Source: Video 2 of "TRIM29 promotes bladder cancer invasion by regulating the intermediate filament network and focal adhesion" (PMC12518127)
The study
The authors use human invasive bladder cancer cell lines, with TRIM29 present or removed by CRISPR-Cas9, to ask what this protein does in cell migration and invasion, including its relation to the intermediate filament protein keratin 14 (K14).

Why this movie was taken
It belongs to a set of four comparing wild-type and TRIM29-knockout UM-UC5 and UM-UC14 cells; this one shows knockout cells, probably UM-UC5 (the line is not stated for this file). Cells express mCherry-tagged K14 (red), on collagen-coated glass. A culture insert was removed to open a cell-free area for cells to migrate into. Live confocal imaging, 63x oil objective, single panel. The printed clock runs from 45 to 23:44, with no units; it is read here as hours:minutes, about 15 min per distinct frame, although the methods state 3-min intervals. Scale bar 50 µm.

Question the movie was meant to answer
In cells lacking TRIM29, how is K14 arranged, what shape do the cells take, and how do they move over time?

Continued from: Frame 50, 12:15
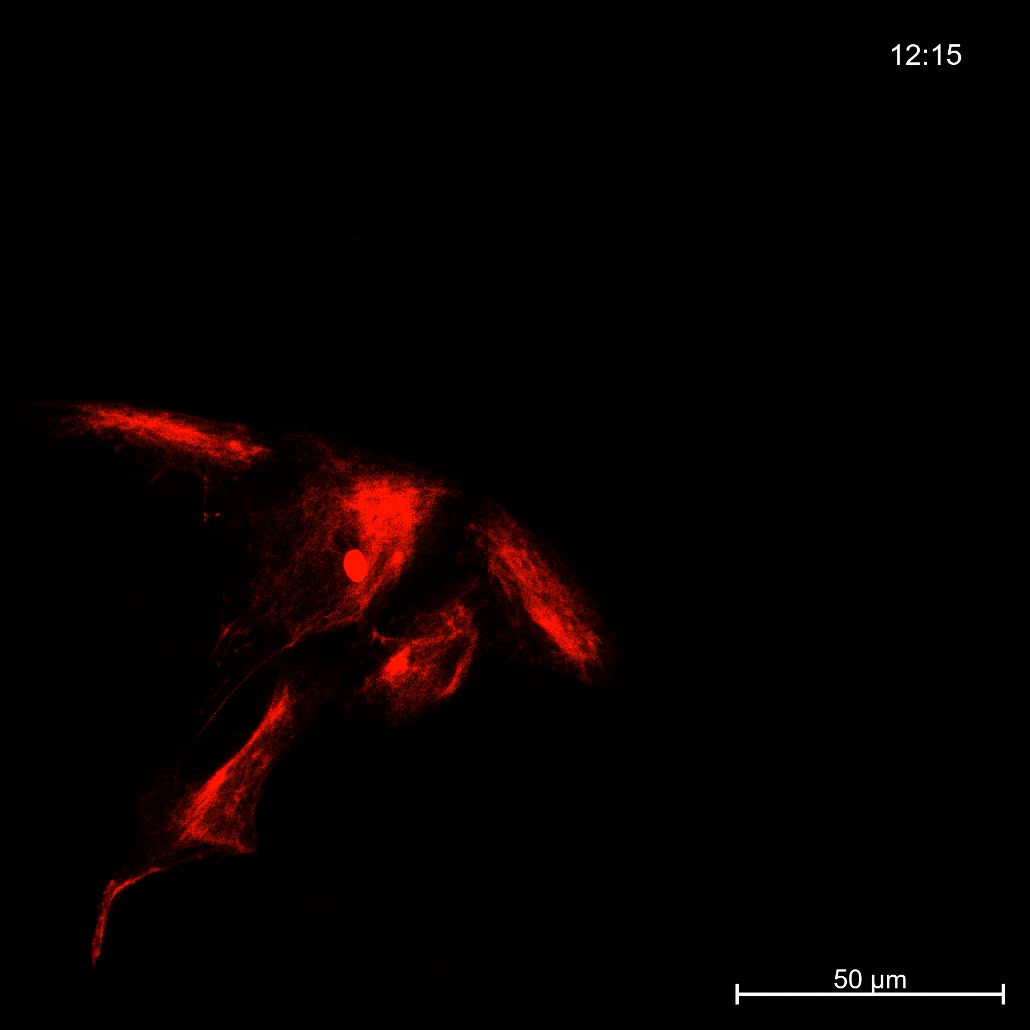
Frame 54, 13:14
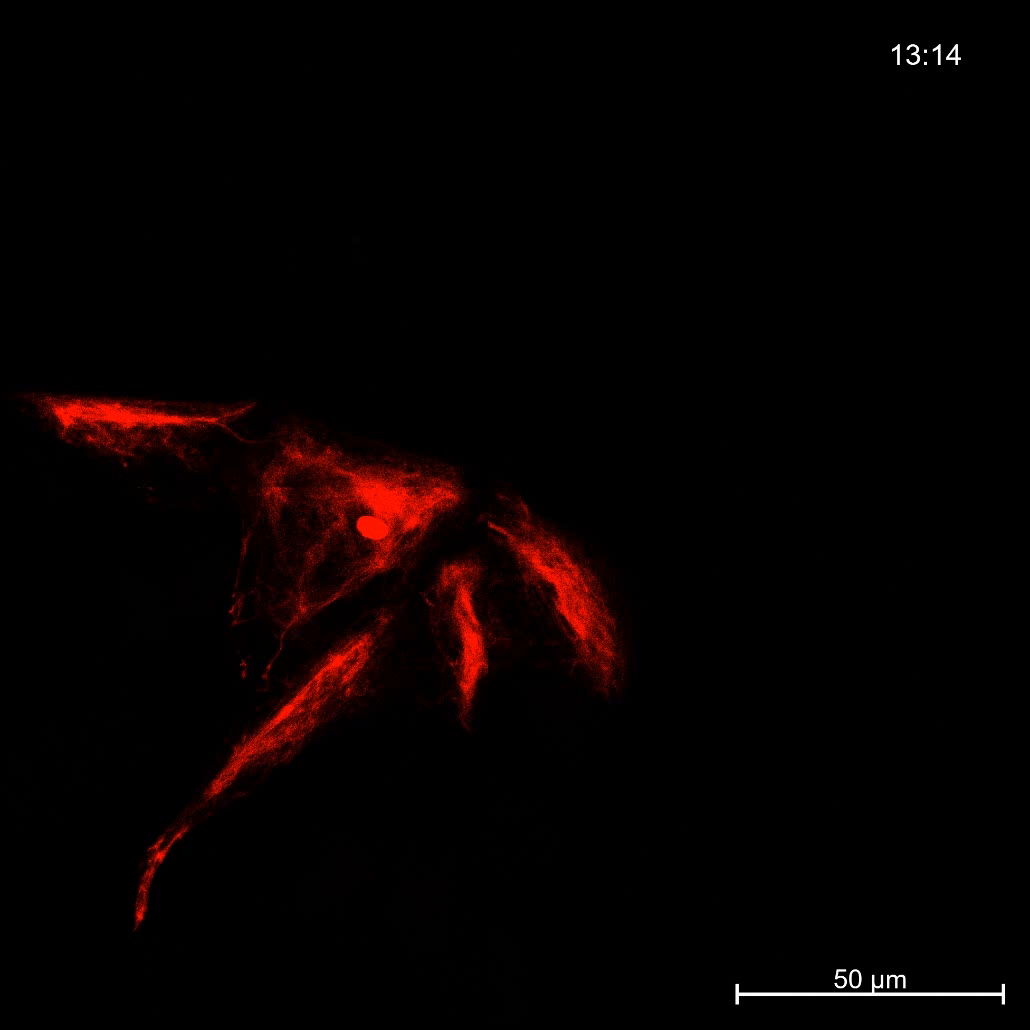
The first follower finally turns protrusion into travel. K14 stays sparse in a faint fan ahead of its old tip until 12:45, then bundles fill the fan by 12:59, as if an actin-driven front extends first and the keratin follows. Its K14 front gains about 23 µm; its tail end catches up about 10 µm, mostly between 12:29 and 12:59, as the wedge becomes a spindle. Rear adhesions are therefore probably releasing, without TRIM29.

The second follower closes its loops into a narrow bundle about 30 µm long while shifting roughly 8 µm toward the other daughter. The former leader draws in its trailing strand by about 17 µm and carries its compact body 8 µm forward, but its front gains little. The left-flank daughter keeps sliding outward; a thin K14 process spans toward the leader, perhaps a stretched contact, though overlap is possible.

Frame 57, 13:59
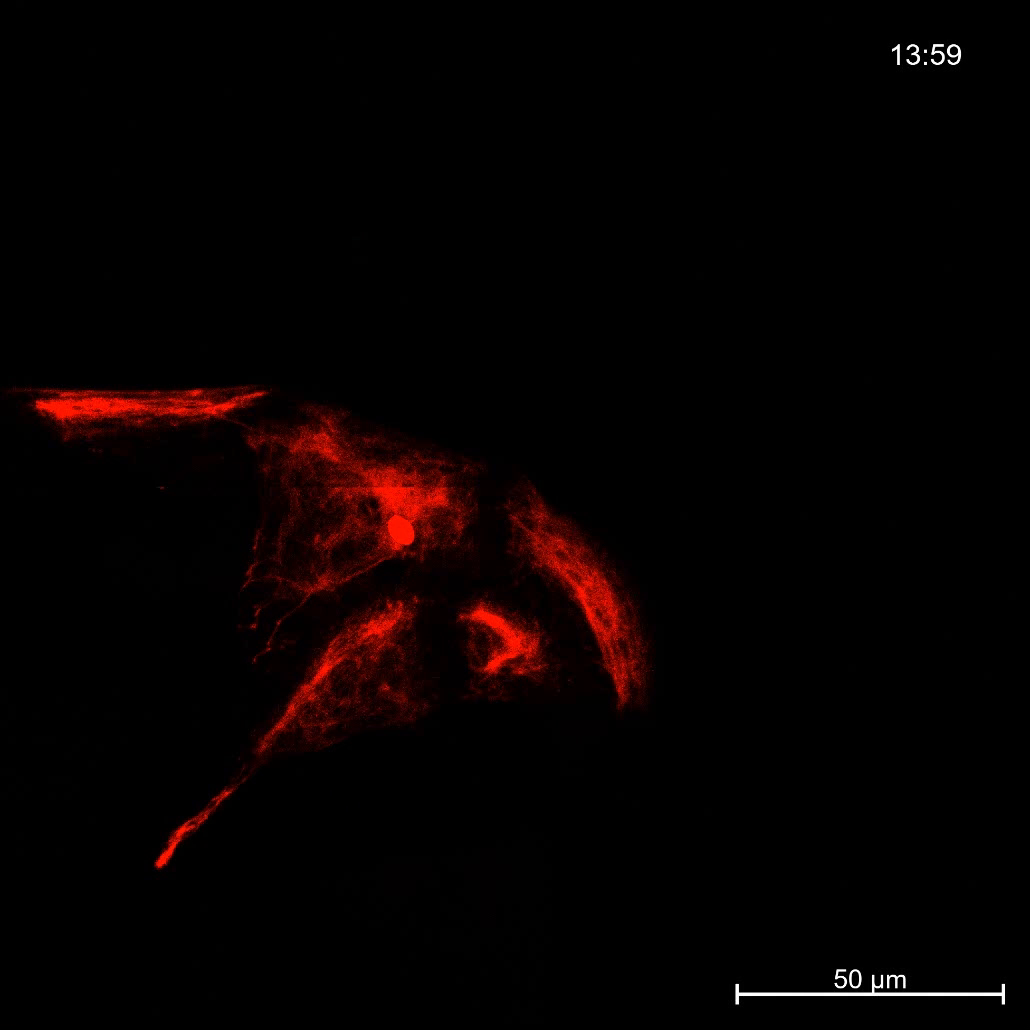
The followers switch from forward thrust to sideways spreading. The first follower pushes a broad flank toward the second: a thin K14 arc traces this margin by 13:29, then a mesh fills behind it, turning the spindle into a fan. This again fits an extending lamella that keratin enters later. A thick cable persists along its opposite flank, probably bearing tension to the tail, whose end moves up about 12 µm and straightens while the tip gains only about 6 µm.

The second follower extends K14 toward the other daughter by 13:29; its bundle then kinks and folds into a crescent as both ends draw in, shortening from about 30 to 18 µm. Actomyosin contraction and rearward flow from the new side front could produce this.

The former leader's frontal K14 loosens as its front gains a few micrometres, and its compact body shifts about 5 µm inward and stays intact. The left-flank daughter packs its trailing mesh into parallel cables, while the other daughter edges about 5 µm outward. Thus K14 bundles and mesh still interconvert within an hour without TRIM29.

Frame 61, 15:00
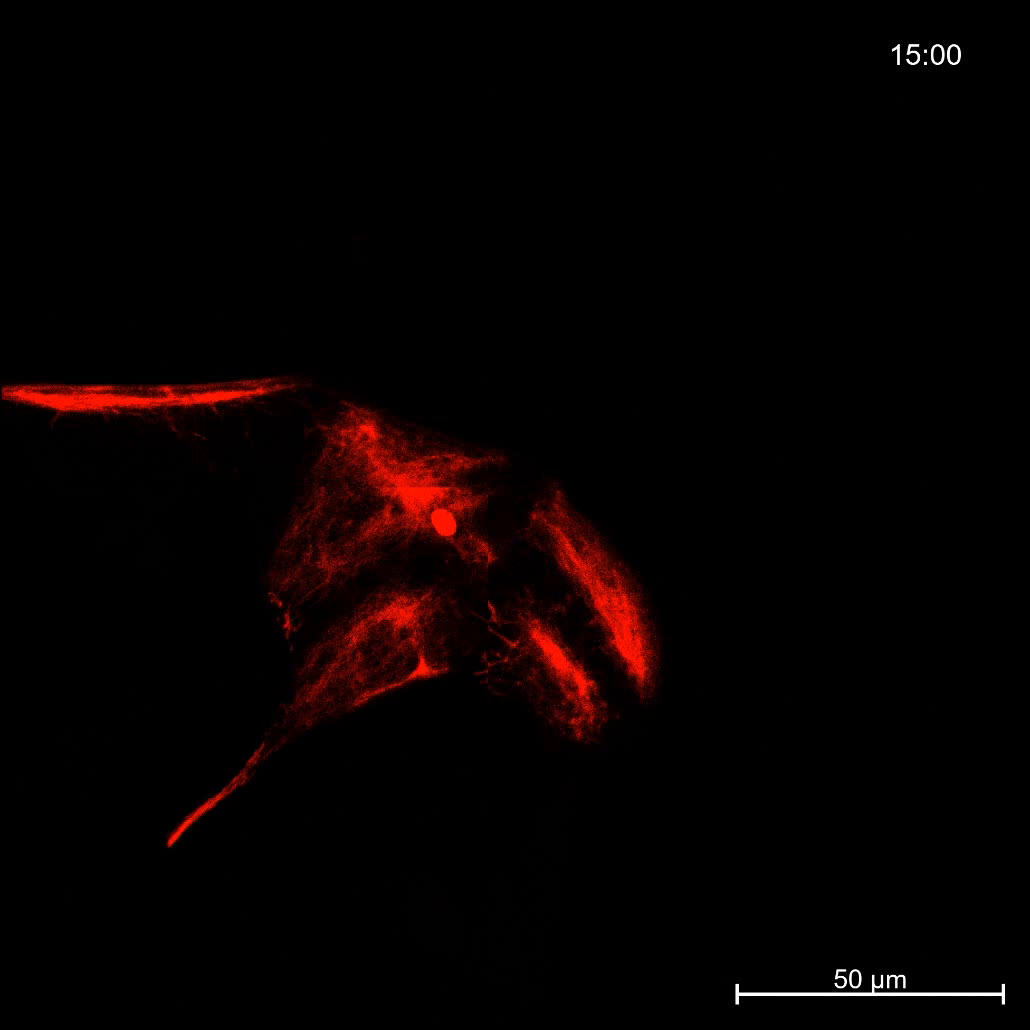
The cells now crawl mainly along the open edge rather than into it. The second follower's K14 crescent shifts about 13 µm toward the other daughter and slightly rearward, straightening into a spindle. By 15:00 branched, beaded K14 strands lie at its old margin, either that margin still retracting or retraction fibres and former contacts left behind. A thin strand linking it to the leader at 14:15–14:29 is broken or gone by 15:00.

The leader moves the same way: its compact body travels about 8 µm intact, its opposite margin draws in, and a K14 loop enters the new side. The left-flank daughter stretches into a narrow cable parallel to the edge, reaching the field boundary.

The first follower's thick flank cable loosens while a new one forms along its concave rear margin, ending in a dense K14 corner from 14:44. Actomyosin tension has probably shifted between anchored points. Its tail still advances about 4 µm, so that earlier cable was not its only means of support. K14 re-polarisation thus continues without TRIM29, but yields little forward progress.

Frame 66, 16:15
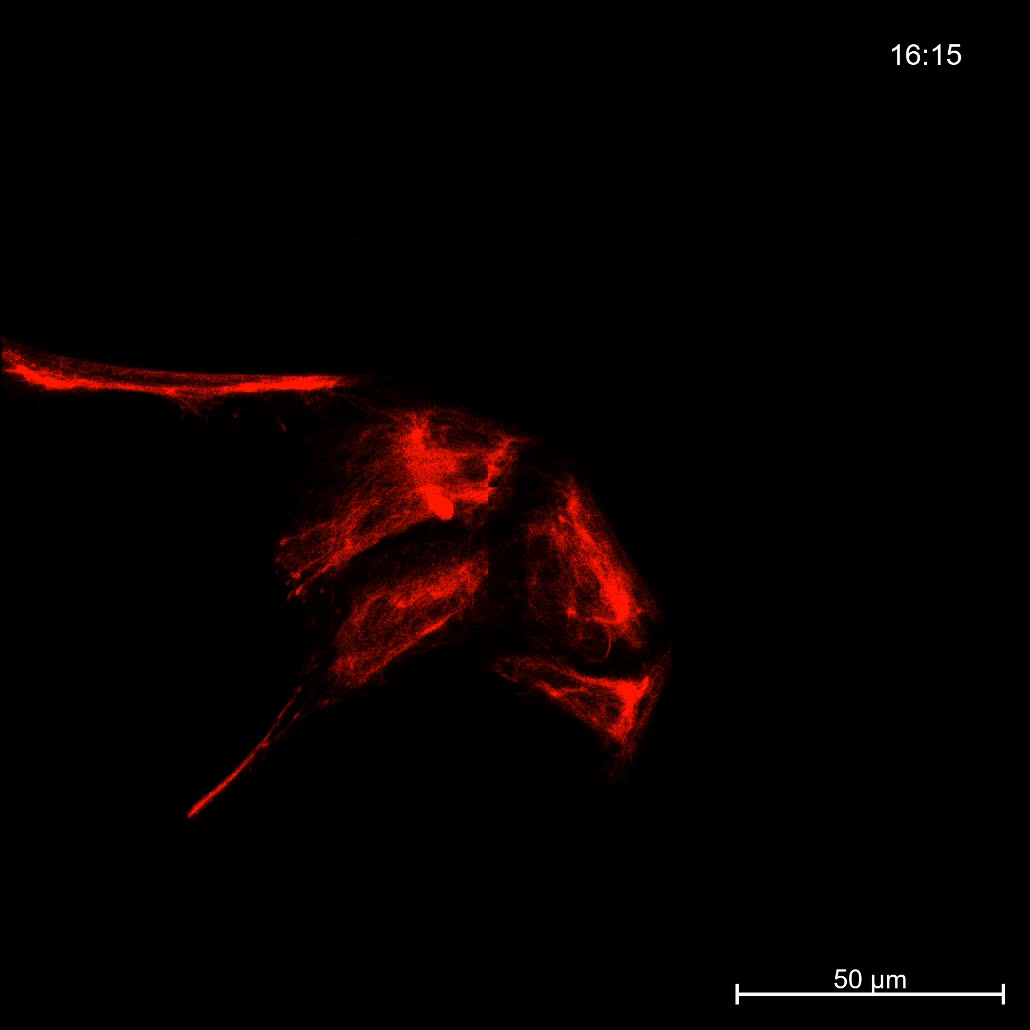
The second follower now crawls around the rear of the other daughter, rebuilding K14 across its new direction of travel. Its dense K14 shifts about 15 µm outward while its tapered rear barely moves. By 16:15 the lengthwise bundle has become a wedge with a thick bar behind the outer margin, probably swept there by actomyosin flow. The beaded strands at its old margin join its network by 15:14 and are drawn into the rear, so they were its own retracting margin rather than abandoned fibres.

The other daughter pulls its rear K14 forward about 8 µm and fills its inner side with mesh by 15:30, perhaps respreading into the space just vacated. The leader shifts its frontal K14 about 11 µm the same way; keratin also thickens toward that daughter, but an image seam crosses it there, so no marginal bar can be claimed. The left-flank daughter reverses, its cable tip extending about 10 µm back toward the leader.

The first follower's dense corner dissolves by 15:30. Its network advances about 10 µm but its tail end only 6 µm, drawing out a thinner tail, so rear release still lags.

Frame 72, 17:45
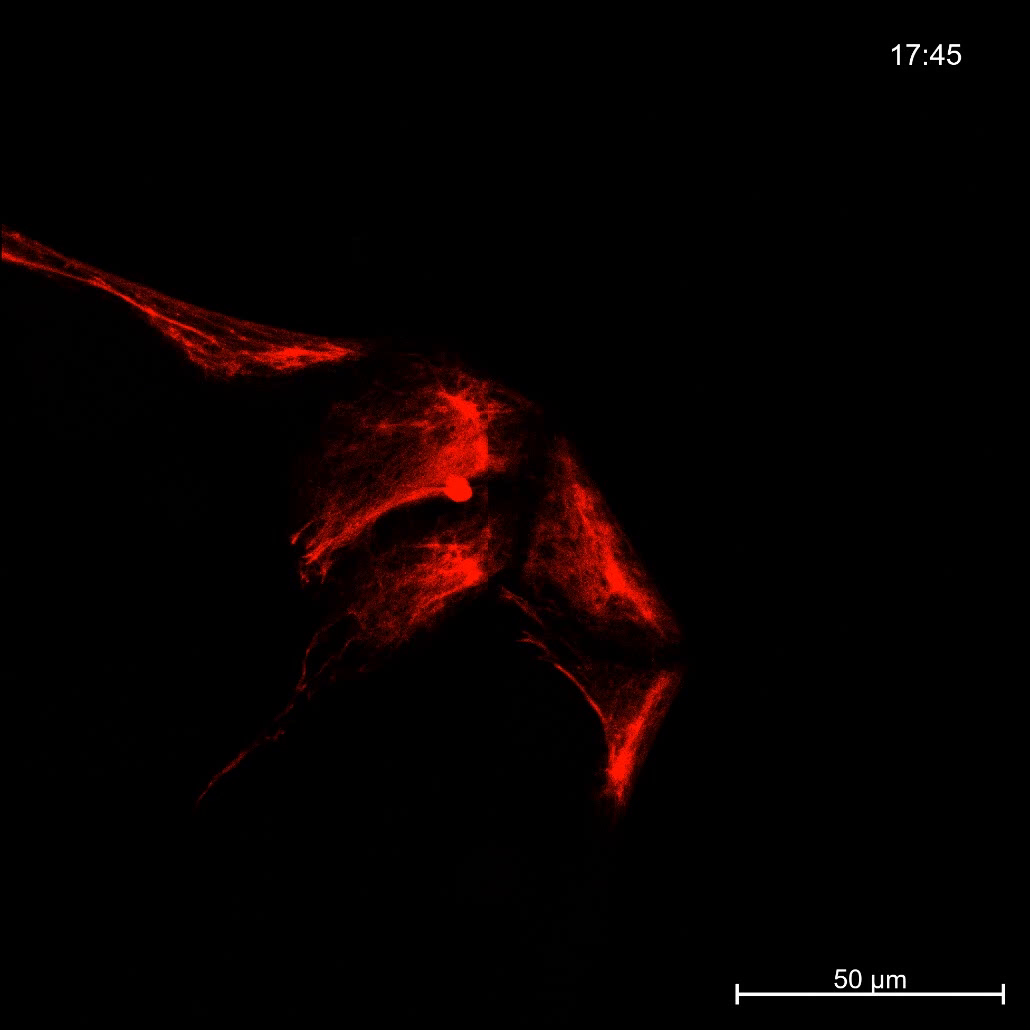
The cells stay close together but spread against one another, and K14 cables form where their margins bow inward between fixed corners. The second follower extends its K14 about 11 µm rearward, mostly by 17:00. Its inner mesh thins to a concave cable opposite a thick outer bar, as expected if actomyosin tension pulls between anchored corners; from 17:30 another fine strand reaches toward the first follower, either a contact or more of its own margin.

The left-flank daughter swings its outer part about 20 µm toward open substrate while its inner tip gains only about 6 µm, and its narrow cable opens into parallel filaments. The leader's K14 front gains about 6 µm, its intact compact body about 5 µm, and its rear stays put as a flank cable tightens. The first follower's tail loses most of its K14, leaving kinked, beaded strands, but its end moves only about 3 µm: filaments probably withdraw or disassemble before adhesion releases, though focus loss could contribute.

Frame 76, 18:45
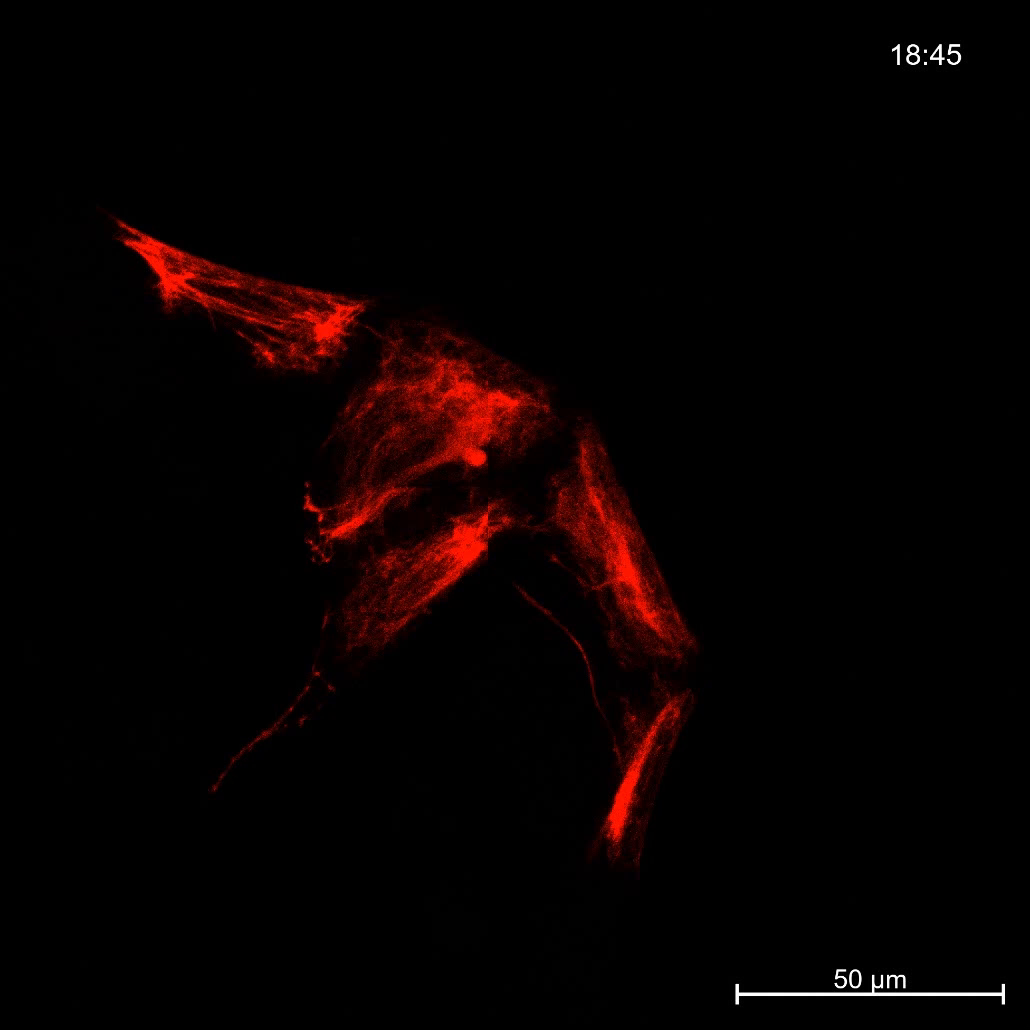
Rear release drives the largest change. The left-flank daughter draws its outer K14 end in from beyond the field edge by at least 18 µm between 17:59 and 18:14, then nearly holds. So abrupt a recoil suggests an adhesion let go under actomyosin tension, although its anchor was out of view. The released filaments condense into two dense foci, one at each end, linked by parallel cables, while the inner tip moves about 9 µm toward open substrate. The shortened cell has probably gripped again and regained tension.

The leader carries its compact body about 7 µm forward and loosens its flank cable into a frontal mesh; its rear moves up about 5 µm, edged by beaded K14. The first follower's dense front gains about 7 µm as its filaments align, but its tail end gains only 3 µm.

The second follower extends K14 about 10 µm rearward, narrowing to a thick bar. Its two inner strands join by 17:59, so the fine strand is more likely its own margin than a contact.

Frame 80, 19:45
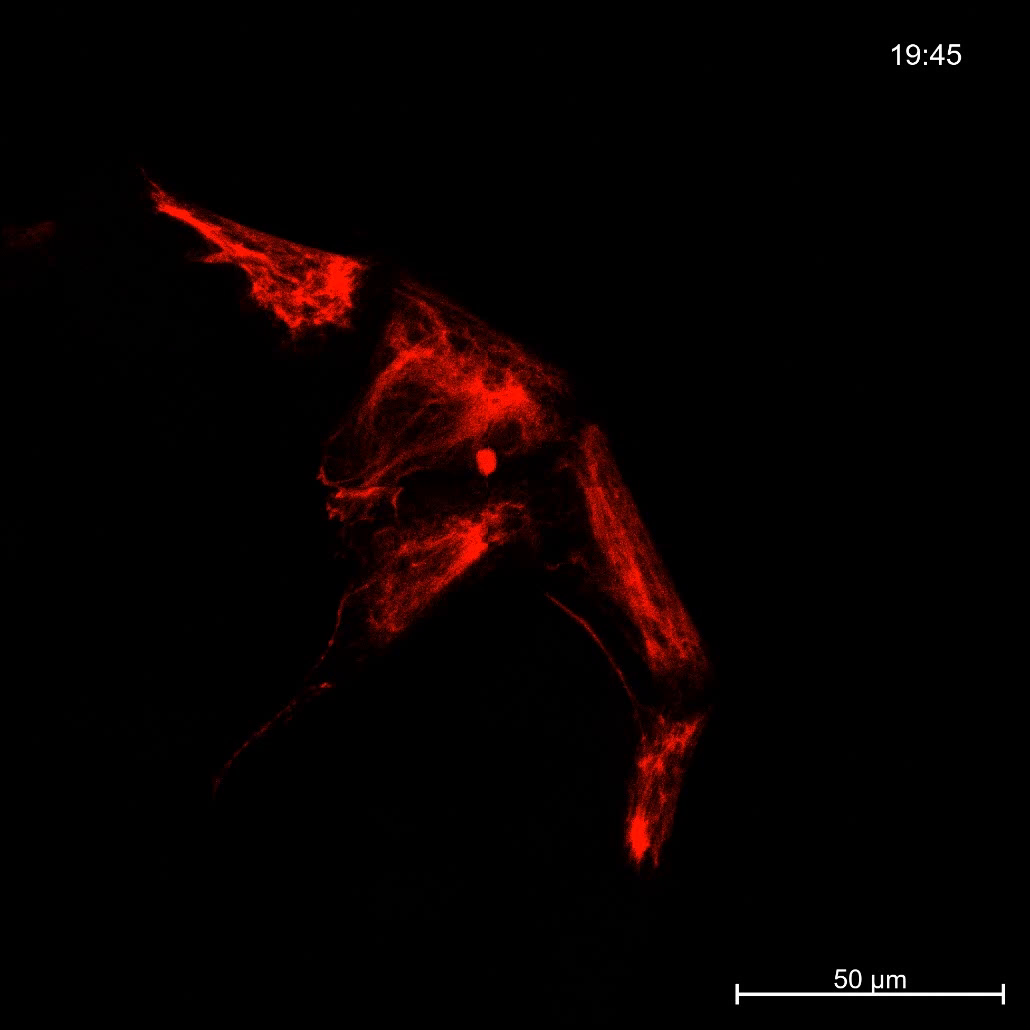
The left-flank daughter turns its regained tension into movement, its inner K14 margin advancing about 8 µm toward open substrate and its outer tip following. Its inner focus rearranges repeatedly before spreading into a broad mesh, while the outer focus merges into a tapering tail. Neither focus therefore marks a lasting anchor; actomyosin forces probably shifted between them.

The leader loosens its rear cable and builds K14 arcs around a dark, perhaps nuclear, space. Its frontal mesh extends a few micrometres nearest that daughter, and its beaded rear moves up about 5 µm. The compact body stays intact as the network withdraws from it, further favouring an aggregate.

The first follower draws its K14 rear forward about 6 µm, but its tail end barely moves, so adhesion probably still holds. The second follower's thick bar opens into mesh, leaving a dense rear focus, while its inner strand sweeps outward about 5 µm.

From 19:30, faint K14 enters beyond the left-flank daughter, probably another cell.

